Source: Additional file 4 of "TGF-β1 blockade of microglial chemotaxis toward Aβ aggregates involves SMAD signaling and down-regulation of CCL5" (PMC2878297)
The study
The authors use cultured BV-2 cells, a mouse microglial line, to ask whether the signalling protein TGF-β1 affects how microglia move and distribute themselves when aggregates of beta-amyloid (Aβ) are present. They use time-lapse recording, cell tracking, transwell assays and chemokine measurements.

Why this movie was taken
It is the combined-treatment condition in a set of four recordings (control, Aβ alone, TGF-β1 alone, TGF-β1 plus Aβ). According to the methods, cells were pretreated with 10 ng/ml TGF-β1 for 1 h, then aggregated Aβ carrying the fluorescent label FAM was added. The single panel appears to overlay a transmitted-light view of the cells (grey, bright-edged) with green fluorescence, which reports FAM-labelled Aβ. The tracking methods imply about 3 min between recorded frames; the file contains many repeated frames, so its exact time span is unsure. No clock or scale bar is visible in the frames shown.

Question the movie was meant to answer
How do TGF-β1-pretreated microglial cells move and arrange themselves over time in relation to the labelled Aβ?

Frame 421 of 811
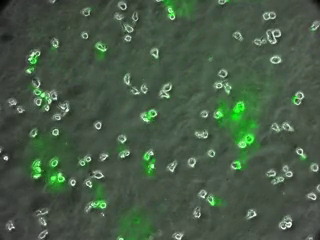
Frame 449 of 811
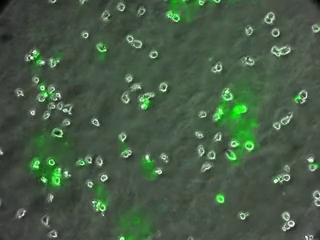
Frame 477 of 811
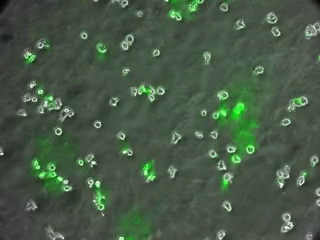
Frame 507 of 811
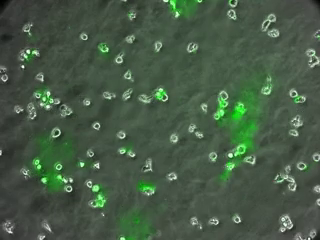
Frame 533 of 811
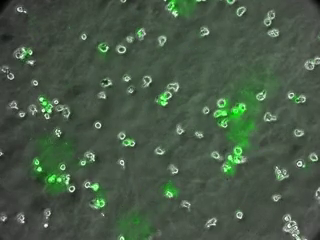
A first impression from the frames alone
One roaming cell can be followed from unlabelled and spread to refractile, then filled with FAM. An unlabelled, spread cell wanders here to about 421, is rounder at 439-449, becomes very bright and compact at 462, and by 485-508 lies against the small cluster as a rounded body with signal across its whole outline rather than only a rim. What is probably the same cell stays there to about 601. The order matters: compaction appears before strong labelling. This could be engulfment, but could equally be mitotic rounding, a coated rounded cell or a dying cell taking up peptide. If the order recurs, rounding may precede or permit Aβ loading instead of resulting from it.

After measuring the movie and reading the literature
One microglial cell shrinks, then turns amyloid-green
In one recording, one microglial cell shrank into a bright ball while still unlabelled, then moved onto an existing patch of fluorescent amyloid-beta and turned green; the sequence is real for this one cell but was not shown to be a rule, and its cause is untested.

The claim kept is narrow: in 1 cell of 1 movie, shrinkage came before amyloid label. The tests that would say why, a death dye, surface quenching and optical sections, do not exist for this recording. The test of a general rule was run and came out against it.

The cell sat spread beside a small amyloid-bearing cluster from frame 301. It rounds at 431-437, shrinks to about half its area, and by 461 is a solid white body. Its green then equals its surroundings, 22 against 24 in unclipped pixels, although centre phase brightness has risen from 80 to 213. Green exceeds the surround from 467-471 and reaches about 77 by 507. On a clock taken by eye from Fig 3C, the solid state leads the label by about 7-12 minutes.

The still frames hid that the ball moves. It travels about 15 pixels onto a plume of FAM-Aβ that was already there and already scored 45-55. About two thirds of its final green is what any object there would show. The remaining 25 units may be its own, but the plume was itself shifting, rising from 58 to 82 just below the cell. Refractility falls again as green rises. Total local green stays within its earlier range, although the upper part ends slightly above it, so import is neither shown nor excluded.

The body is securely compact for about 75 minutes and gives no daughters; later the site holds small bright bodies, whose identity is uncertain. I infer a dying cell lodged on amyloid. Engulfment by a living rounded cell remains possible, as does capture by a neighbour whose green material extends towards the ball just as labelling starts. At about six pixels across, with coarse colour and clipping, 'filled' cannot be told from coated.

An automatic scan that finds this cell unaided gives 35 initially unlabelled compact tracks in this movie. Three gain label and only this one does so cleanly. In the Aβ-only movie the scan flags 4 of 109, uninspected, and 0 of 15 at the strict threshold. FAM-bearing cells also occur as open rings. Compaction is not sufficient for loading and not shown to be necessary.

The paper shows this recording in Fig 3C and its tracks in Fig 4, but reports only clustering and migration. The nearest paper opened reports dying neurons carrying Aβ that microglia engulf (PMC11425970). What is left is a sound single-cell anecdote with an ordinary likely explanation.

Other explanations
1. Live rounded cell engulfing Aβ after contact (about 20%). For: excess over haze still grows at 491-507. Against: shrunken, nearly in place after 501; rim and interior not separable.
2. A FAM-bearing cluster cell pulls in, covers or engulfs the body (about 15%). For: green material from the cluster extends towards the ball at 465-477, when label begins, and the ball then approaches it. Against: a dark gap mostly remains; no cup seen.
3. Mitotic rounding (about 3%). Against: area halves and no paired daughters appear.
4. The order is a display artefact, green hidden while the cell is white (about 5%). Against: unclipped pixels stay within about 3 units of the surround at 429-465. Overlap with haze does, however, explain most of the final green.
5. Different cell (about 2% to frame 525). Against: continuous images.
General claim, 'rounding precedes or permits loading': test run and came out against it. 3 of 35 initially unlabelled compact tracks in the main movie gained label, 1 of 35 cleanly; 1 of 7 at a stricter threshold (this same cell). 12 of 47 tracks were labelled when they entered the scan. FAM-bearing cells also occur as open rings. Compaction is therefore not sufficient, and is not shown to be necessary.

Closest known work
Nearest opened: PMC11425970 (passage read). Same: dying cells with exposed phosphatidylserine colocalise with oligomeric Aβ in live imaging, and microglia engulf it. Differs: neurons, oligomers, a marker of exposed phosphatidylserine. Left as new: only that one BV-2 microglial cell showed shrinkage before FAM-Aβ gain.
PMC2878297 (source, opened): same recording; clustering and migration only.
Abstracts seen in search, not opened: PMC8790469 (FAM-oAβ uptake by BV-2), PMC8737330 (microglia carry Aβ), PMC5327471 (fibrils at cell surfaces). Work saying that microglia die after Aβ uptake is recalled but was not retrieved, so it is an untested lead.

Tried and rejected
Cell swap: rejected to about 525. Clipping: unclipped pixels keep the order. Mitosis: rejected on area and duration. Recurrence scan: finds this cell unaided (455-539, 28 to 86 against surround 25 to 29) but only 3 of 35 in main and 4 of 109 in S2 (0 of 15 strict). Two other main-movie hits inspected: a cell small and round throughout, reached by Aβ at about 217, and an ambiguous gain at the same site. The scan tests solid bright bodies, not death, and in S2 it separates rings from solids poorly. Not usable: body counts across movies (different contrast) and step speeds (segmentation merges with a neighbour); the first count gave no output. Literature searches found no report of this order in microglia.

